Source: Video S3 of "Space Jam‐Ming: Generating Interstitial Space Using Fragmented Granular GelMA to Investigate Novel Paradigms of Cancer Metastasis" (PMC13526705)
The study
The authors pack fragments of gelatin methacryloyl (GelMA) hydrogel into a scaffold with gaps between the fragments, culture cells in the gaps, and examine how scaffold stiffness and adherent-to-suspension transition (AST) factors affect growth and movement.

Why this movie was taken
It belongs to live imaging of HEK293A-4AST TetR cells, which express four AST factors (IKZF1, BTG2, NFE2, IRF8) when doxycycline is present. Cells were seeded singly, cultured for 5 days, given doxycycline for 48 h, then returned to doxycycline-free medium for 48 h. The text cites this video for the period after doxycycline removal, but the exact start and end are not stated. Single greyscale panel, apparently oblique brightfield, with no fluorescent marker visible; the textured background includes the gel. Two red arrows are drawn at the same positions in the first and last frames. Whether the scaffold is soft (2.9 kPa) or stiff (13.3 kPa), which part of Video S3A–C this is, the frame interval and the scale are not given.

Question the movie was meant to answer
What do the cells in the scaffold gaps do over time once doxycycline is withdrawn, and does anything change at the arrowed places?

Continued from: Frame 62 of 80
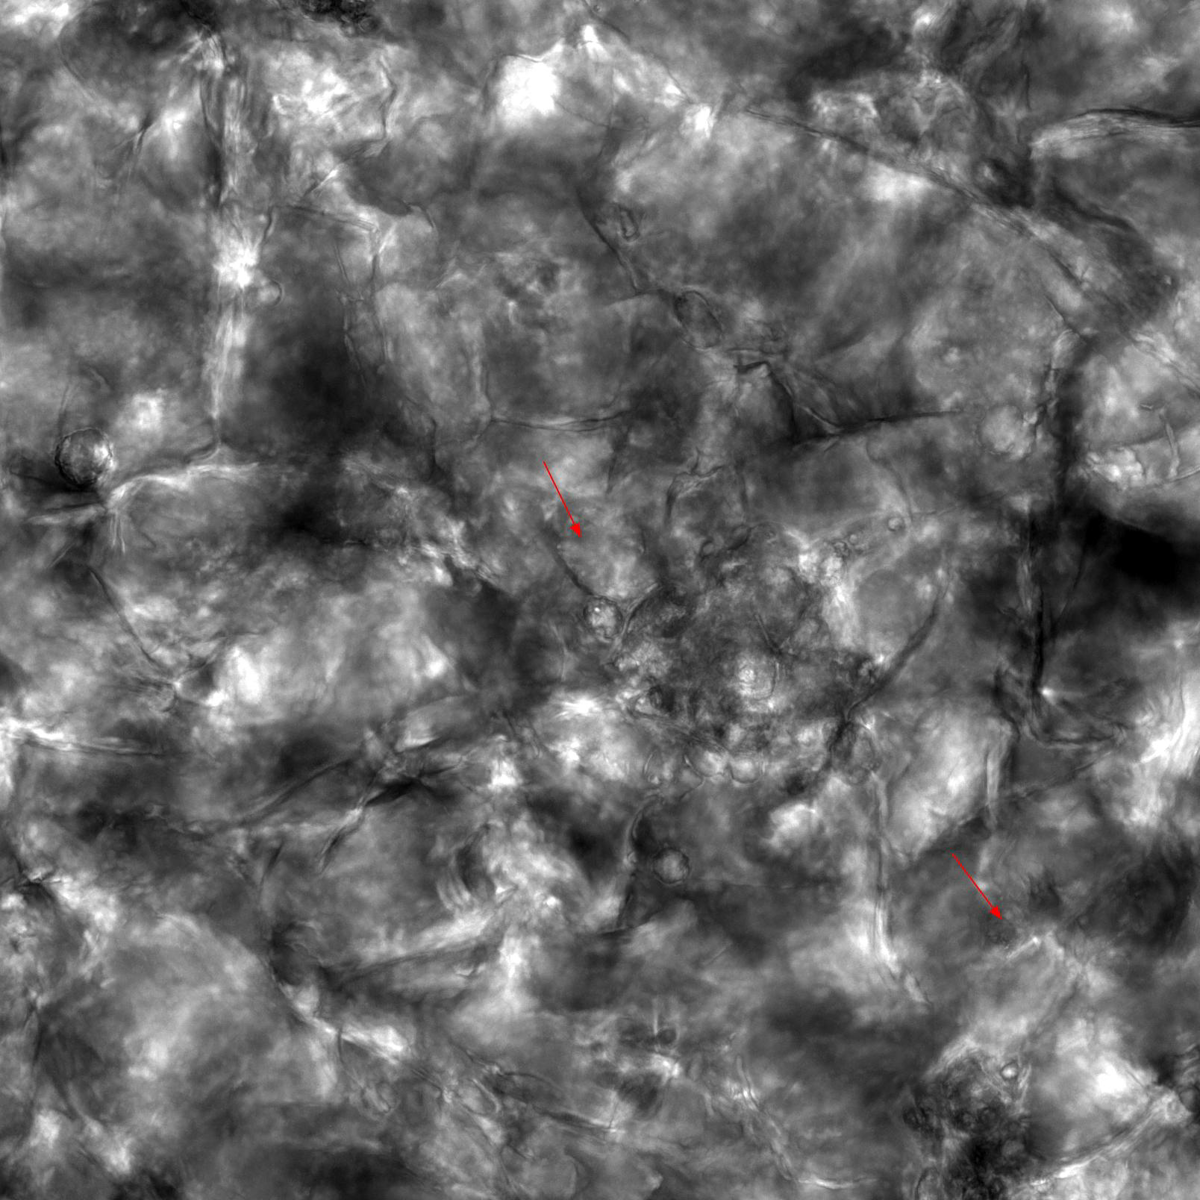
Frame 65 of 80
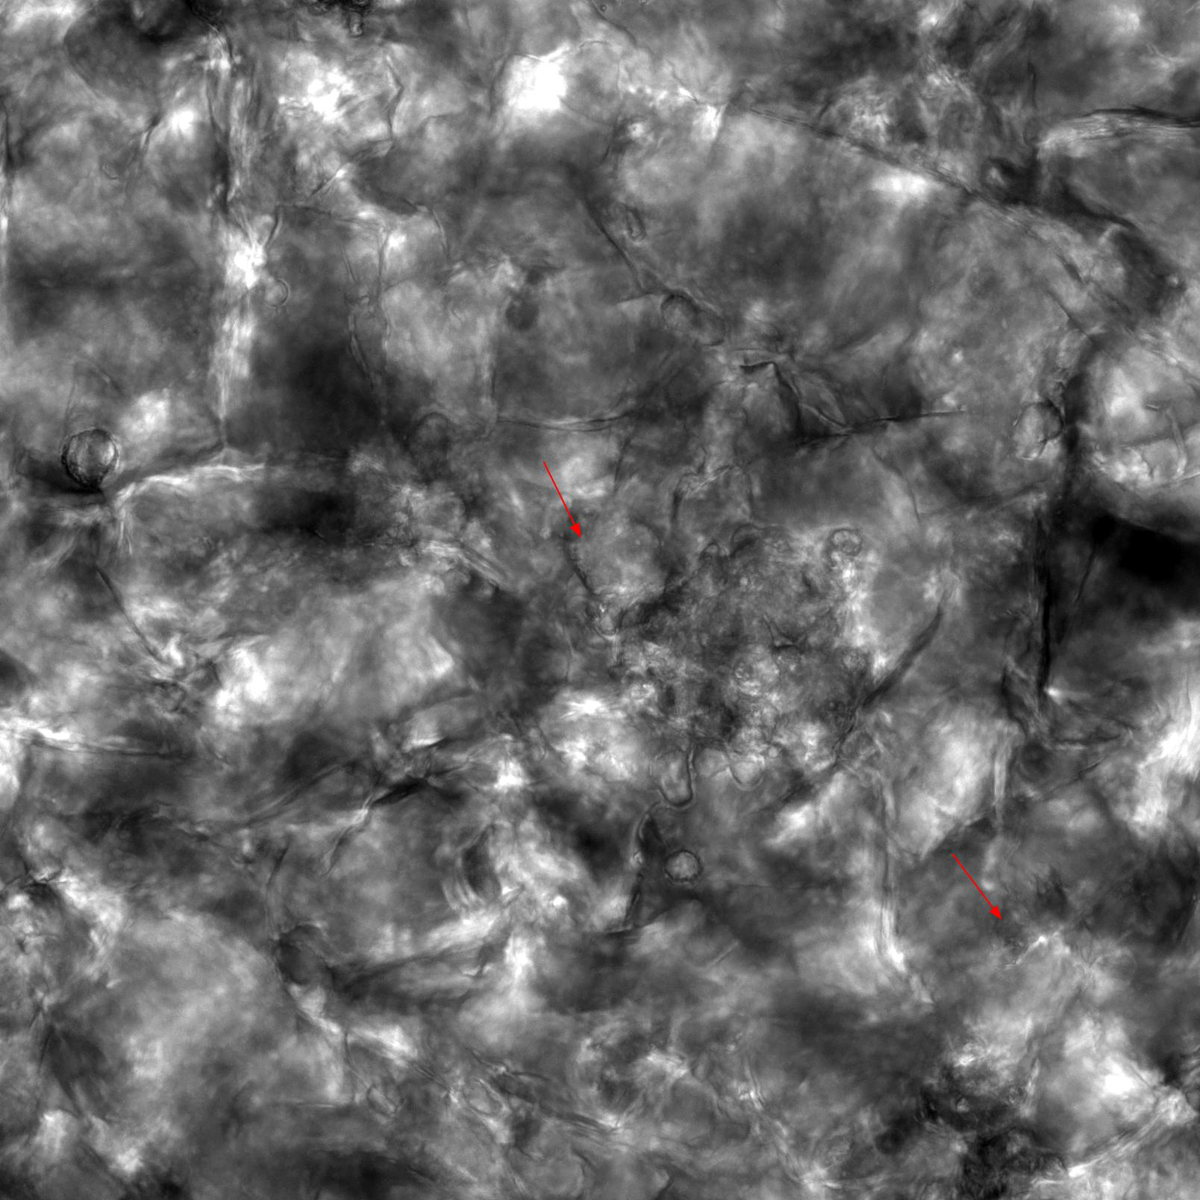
The caged colony pushes a smooth, blunt finger from its lower margin toward the round body beside the seam. The row of lobes there first reduces to two rounded bulges, and one then lengthens, mostly in the last step, while the gel shifts far less. Cortical contraction driving a large bleb or squeezing out a surface cell would explain this without firm integrin grip. The finger stops short of the seam body, and no detachment is visible.

At the upper shoulder, the small body that had advanced flickers in and out near its outer position and is then lost. Its earlier path therefore does not establish release; it may have been a retracting bleb. A larger ring-like body sharpens on the shoulder itself, with no clear link to it.

Far across the gap, another round body travels about half its diameter toward a dark fragment edge, then stops there, still round. The long-trapped body stays put, and no spreading is seen.

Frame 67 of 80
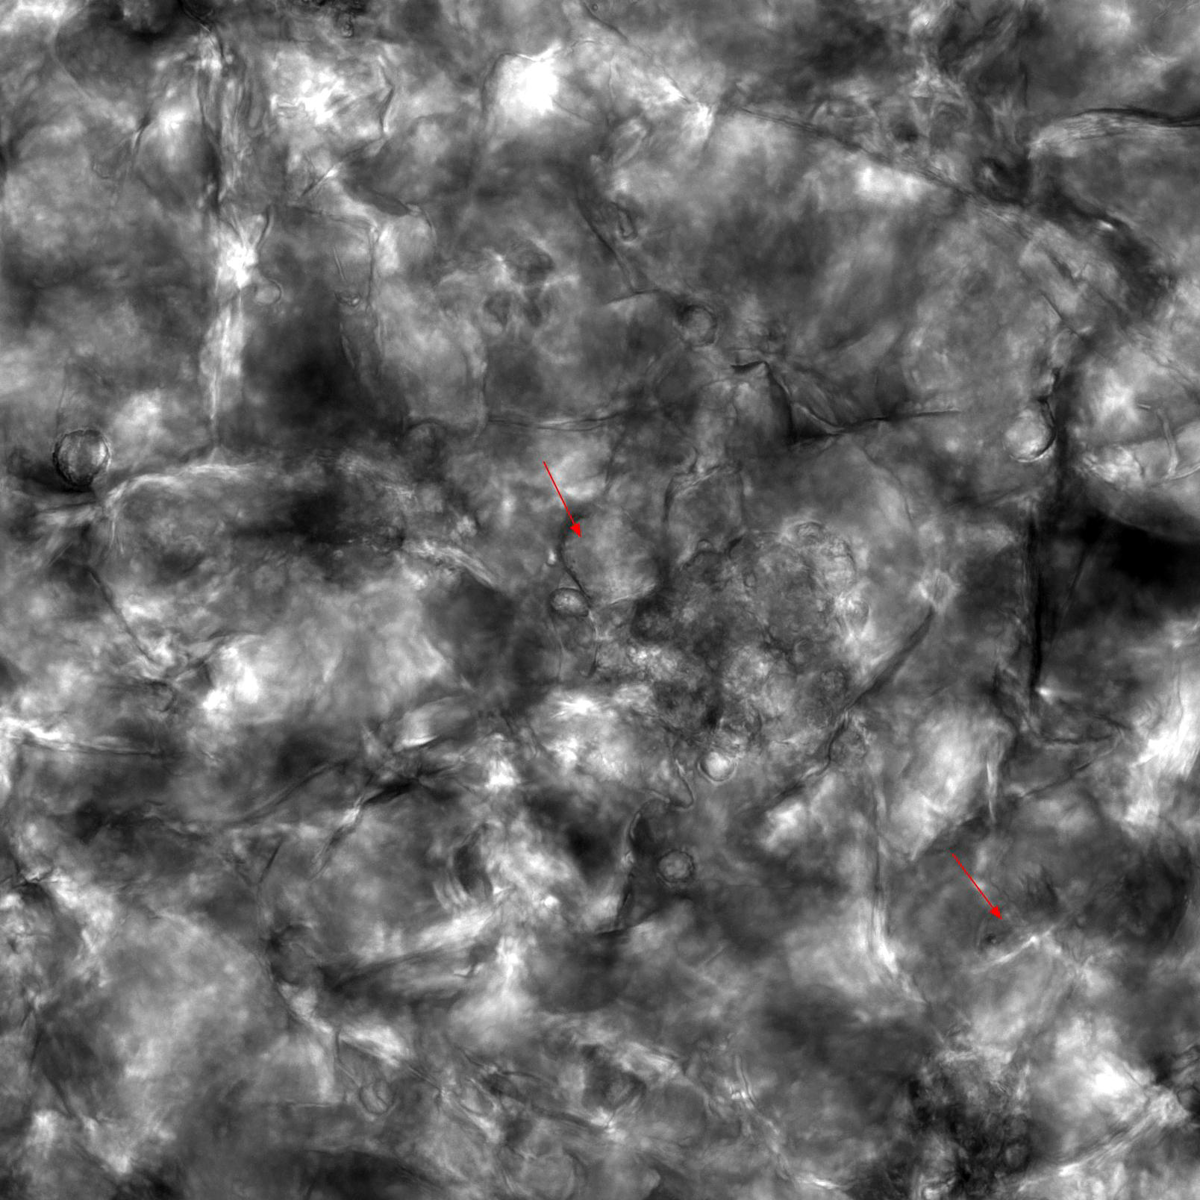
The colony's lower finger collapses rather than releasing a cell. Over two steps it loses its smooth, blunt shape and becomes a thin, angular outline reaching the top of the nearby seam, while the round body beside that seam moves only with the bed. A large bleb losing pressure or a surface cell being pulled back would fit; a first grip on the gel is possible, but nothing flattens there. The neighbouring lobe rounds into a brightly rimmed body still touching the colony.

Just below the upper arrow tip, a dark-rimmed round body appears in one step and persists. It lies outside the junction where a smaller body sat before, so a loose surface cell may have slipped outward, but no intermediate position links them.

The oval body on the seam above slides along it by roughly half its diameter or more against the drift, and rounds up, as a weakly gripped cell would. The shoulder's ring-like body is lost into a broader lobe. A small dark granular body beside the lower arrow tip remains tentative.

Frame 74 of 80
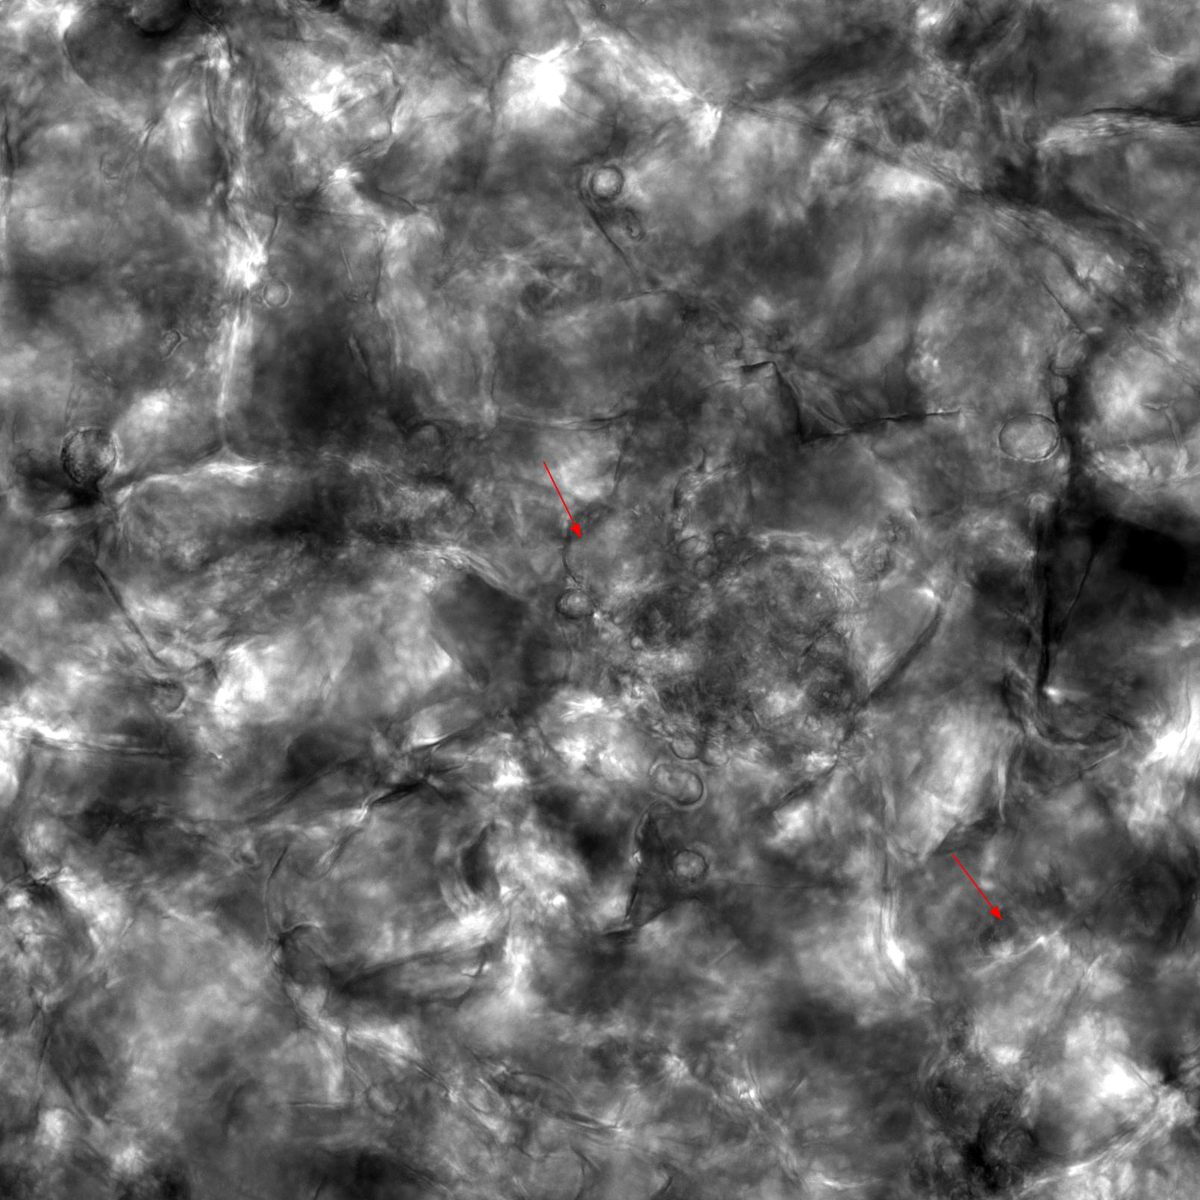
The colony's upper shoulder, on the flank away from the upper arrow, sends a protrusion of several rounded lobes into the gap. A knob rises, the lobes lengthen into a beaded chain, the tip swells into a cap, and the structure then narrows and finally shortens without detaching. Blebs or rounded surface cells driven by cortical contraction would explain this without firm grip on gel.

At the lower margin, the angular outline becomes a smooth, two-lobed body above the still-stationary cell by the seam. The finger's collapse was therefore not final; continued blebbing or rounding is likelier than re-attachment.

The cell beside the dark fragment edge widens into a smooth oval and eases slightly away, so it is deformable and not firmly anchored. The cell on the seam above, just rounded, lengthens back toward the junction and becomes fainter, leaving a two-lobed outline along the seam. A sharply rimmed round body appears farther up that seam in the last step, with no connecting path.

Beside the lower arrow tip, the dark granular body becomes clearly distinct again from about frame 71 and keeps its place, so a cell or dense fragment probably remains lodged there. The cell below the upper arrow moves only with the bed. Small groups of dark bodies keep rearranging in two other gaps.

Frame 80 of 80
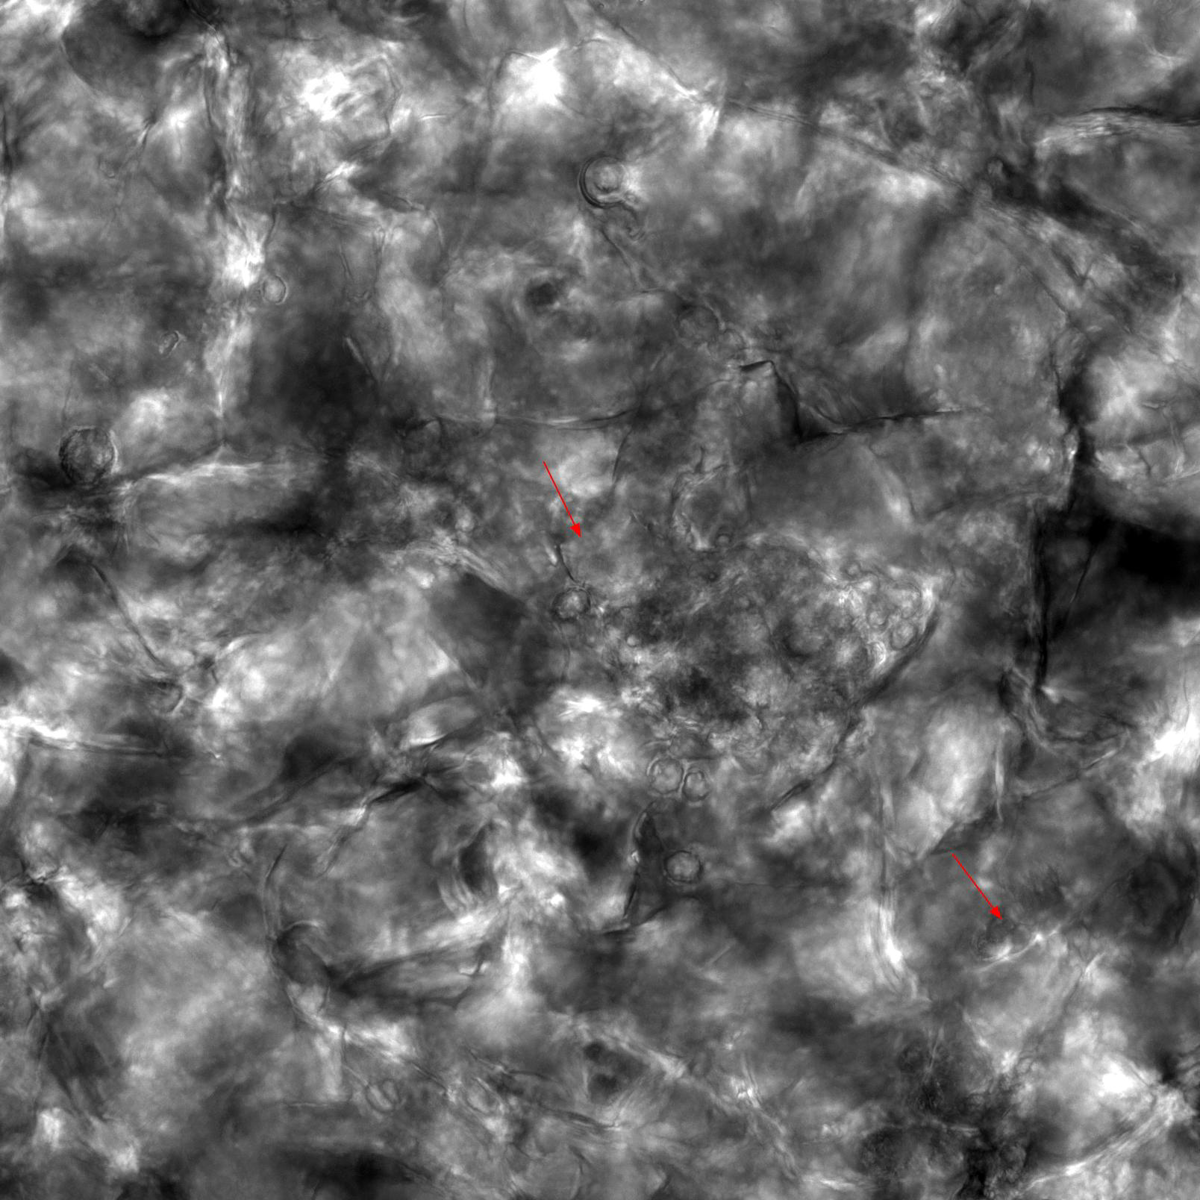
The colony fills the gel pocket on its flank away from the upper arrow, its clearest outward advance so far. Bright, lobed bodies enter the pocket in the first step. Rounded outlines then accumulate until they reach the curved fragment edge, while that edge barely moves. Surface cells are probably squeezing or blebbing into free space under cortical tension. Two round bodies from the shoulder protrusion briefly sit side by side, then lie within or fade into this margin. Division could contribute but is not resolved, and focus may sharpen the outlines.

On the seam above, the two-lobed outline resolves into two adjacent round bodies. The cell may have divided after rounding, or a second cell may have come into focus; no separation is caught. The lower margin's two-lobed body likewise ends as two adjacent rings, with no division shown.

The seam cell below and the long-trapped cell stay round and in place. The deformable oval beside the dark fragment edge fades over several steps, with no exit path. The cell below the upper arrow persists, and a dark granular body stays lodged beside the lower arrow tip. The movie ends without visible spreading on the gel and with the colony still cohesive.

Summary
Packed GelMA fragments leave interstitial gaps where HEK293A cells can grow as caged colonies or sit singly. In other work, AST factors lower integrin and matrix expression, cells keep growing in clusters, and detachment reverses after doxycycline withdrawal (PMC10061822). Here adhesion may lag behind transgene shut-off, but neither is reported by a marker. Times are frame numbers, since the interval is unknown.

Frame 1 is most likely the same region at another focus and cannot serve as a baseline. From frame 2 a compact colony lies beside the upper arrow. Through frame 25 it stays bounded while surface cells bulge and withdraw. A loose cell moves to a far seam (frames 23–28), then stays trapped and round. A small round body leaves a probable second colony and reaches the lower arrow (about frames 31–38). Another loose cell rises from just above the main colony to a seam junction (frames 40–48) and squeezes along the seam (frames 49–53). Lobes and fingers extend and retract at the colony's lower margin (frames 47–74), and by frame 80 rounded bodies fill the adjoining gel pocket. Contractile cortex with weak gel grip probably explains this, but focus changes contribute throughout.

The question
The movie answers partly. Cells remain rounded or smoothly deformable, the colony loosens and its edge advances by one and a half to two loose-cell diameters into free space, and single cells move along gaps and then lodge. The clearest is the seam cell, which travels about two and a half cell diameters in three frames (50–53). It is first distinct just outside the colony, so whole-cell movement is shown but release from the colony is not. No cell visibly spreads, so re-attachment is not established.

At the upper arrow, a smooth lobe, wider than a single loose cell, is visible at frames 23–29 and again from frame 38; it reshapes, and part of its rim is still traceable at frame 80. A round body lies just below the tip from frame 66. At the lower arrow, a granular body arrives by frame 38, is displaced at 46–48, returns, fades around 54–70 and is distinct again at 71–80; its identity across the gaps is probable, not proven. Doxycycline dependence cannot be judged without a control.

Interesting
First, a round cell lengthens, bends around a gel corner and rounds up farther along the seam (frames 49–57), and colony-margin lobes cycle out and back (47–74). Both fit low-adhesion, contractile motility; fluid flow or, for the lobes, dying cells are alternatives. Confidence is high that the seam cell moves, moderate for the lobe cycling, low for mechanism. F-actin and membrane reporters, blebbistatin, tracer beads for flow and a caspase dye would test it.

Second, the colony changes from a compact mass (frame 14) to a looser one filling its pocket (frame 80). Since AST is reported to spare cell–cell adhesion (PMC10061822), proliferation pushing cells outward is a real alternative to weakened cohesion. Confidence is moderate for loosening, low for cause. Nuclear and membrane labels with z-stacks, plus cadherin staining, would separate these.

Third, the trapped cell stays round against gel from frame 28 to 80, although GelMA carries integrin-binding motifs (PMC6165498). Its adhesion machinery may recover slowly, or it may be dying or caught without firm contact. Confidence is high that it stays round, low about why. Active-integrin or paxillin imaging, AST protein levels and a viability dye, with never-induced controls, would distinguish these.

